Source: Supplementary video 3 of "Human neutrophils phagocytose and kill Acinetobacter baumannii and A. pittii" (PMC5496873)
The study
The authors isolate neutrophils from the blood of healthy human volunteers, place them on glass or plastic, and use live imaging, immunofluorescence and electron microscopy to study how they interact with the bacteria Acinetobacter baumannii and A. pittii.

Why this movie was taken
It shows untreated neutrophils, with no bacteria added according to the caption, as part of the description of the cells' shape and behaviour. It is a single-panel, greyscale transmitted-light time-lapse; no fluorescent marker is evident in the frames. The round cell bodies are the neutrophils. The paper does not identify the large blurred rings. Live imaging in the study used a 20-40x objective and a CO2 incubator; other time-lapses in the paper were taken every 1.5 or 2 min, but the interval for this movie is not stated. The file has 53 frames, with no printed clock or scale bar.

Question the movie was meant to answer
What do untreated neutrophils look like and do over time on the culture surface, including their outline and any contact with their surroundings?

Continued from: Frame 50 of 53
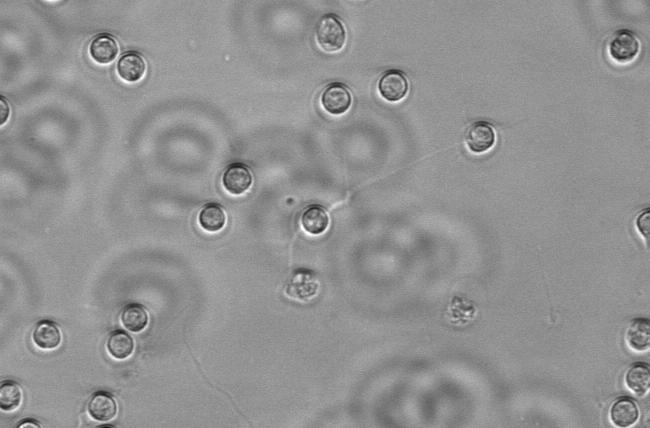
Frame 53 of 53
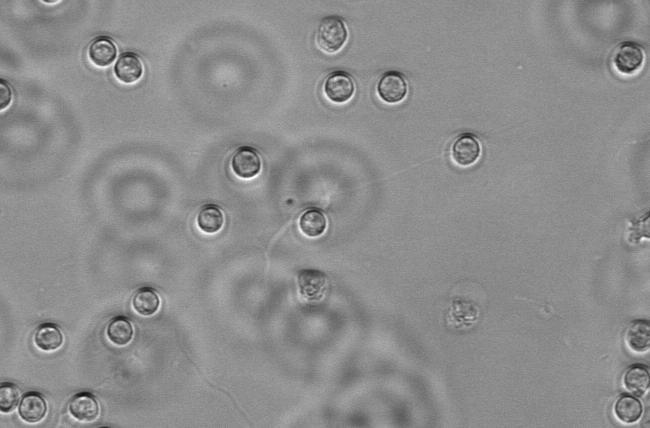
The untreated neutrophils end the movie mostly round and unpolarised, still moved by layered flow. The strand beside the irregular cell proves to be a free tail: that cell shifts slightly one way while the strand swings the other, with the suspended cells, and ends hanging beside its round neighbour without reaching it. A brief attachment could have released, but no link is needed. The irregular cell still rounds and squares off, so its reshaping does not depend on the strand.

The upper-right neutrophil slides along its cord toward the snag. Fibre tension or the upper current could each do this.

The pale-zone cell's balloon-like area is visible again one frame step later and persists, toward the upper edge, arguing against rupture; its loose granules still suggest damage. The right-hand cell goes from teardrop to a jagged, pointed body, perhaps stretched by tethers, protruding or collapsing, but it is cut off by the field edge. The fibre-bearing node below it reorients freely, with no cell visibly attached.

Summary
Neutrophils circulate as round cells and normally need integrin adhesion and polarised actin to crawl. Here, without added bacteria, most stayed round and showed no sustained polarity from frame 1 to 53. Elapsed time is unknown because the frame interval is not given. Loose cells drifted and swayed back (frames 7-17), while blurred, probably suspended cells kept moving toward the lower edge and mostly to the left throughout, often against the surface cells (frames 19, 44). This suggests a steady current above the surface and weaker, changing motion near it. Adhesion differed between cells and over time: the irregular cell held position for much of the movie while changing outline, then slipped away from its neighbour (frames 44-50).

Long, flexible fibres accompanied a few cells. The upper-right cell's splayed strands (frame 1) gathered into a cord (frames 7-14), about seven cell diameters long in frame 25, which bent, swept across the field (frames 25-32) and apparently snagged beside another cell (frames 37-53). Cell contacts were mostly temporary. One coarse cell carried a smooth, clear bulge through most of the movie; it moved round the granules, from their right side (frames 1-6) through the underside (16-22) and left (29-37) to the top (38-53), as on a slowly turning cell.

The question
Partly answered. Most untreated neutrophils are smooth, round, granular and weakly attached, with no convincing directed crawling (frames 1, 14, 25, 32, 53). A minority differ: one is irregular and reshapes, one has a clear balloon-like bulge, one becomes coarse and briefly square (frames 31-32), and one repeatedly shows a short appendage. Contact with the surroundings includes unequal surface adhesion, passive and reversible cell contacts, and long fibres that extend several cell diameters (clearest in frames 14, 25 and 32). The authors' caption calls these large filopodia. The movie cannot show what the fibres are made of, whether they were made here or during isolation, or the true speeds. Without an infected field, it gives a baseline but no comparison.

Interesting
First, untreated neutrophils carry long fibres that bundle and snag. Filopodium-like cytonemes of living neutrophils reach more than ten cell diameters (PMC7014225), so they fit the length; tethers pulled from rolling neutrophils reach roughly 20-30 µm (PMC8230032, PMC4928115), so simple tethers fit less well; DNA released by damaged cells remains possible. I am confident the fibres are flexible and that at least one is attached to a cell, but not of their composition. Membrane, actin and DNA dyes, followed by DNase, would separate these.

Second, the coarse cell's clear area fades when blurred rings overlap it, and once for a single frame (frame 50), but otherwise can be followed round the cell. A persistent swollen membrane bulge on a turning cell is likely; damage is moderately likely, because its granules end looser (frames 44-53); rupture is unlikely. Propidium iodide with a membrane dye and fast z-stacks would test this.

Third, the right-hand cell shows a short appendage on different sides (frames 3, 12, 16, 24-27, 30, 33-36, 38, 41-48). In frames 30-31 it vanishes as the cell jumps by about nine-tenths of a diameter, but neighbouring loose cells move nearly as far, so rotation of a bleb or attached material is at least as likely as recoil of an anchored tether. Faster imaging with membrane and actin labels, with and without β2-integrin blockade and under controlled flow, would help.

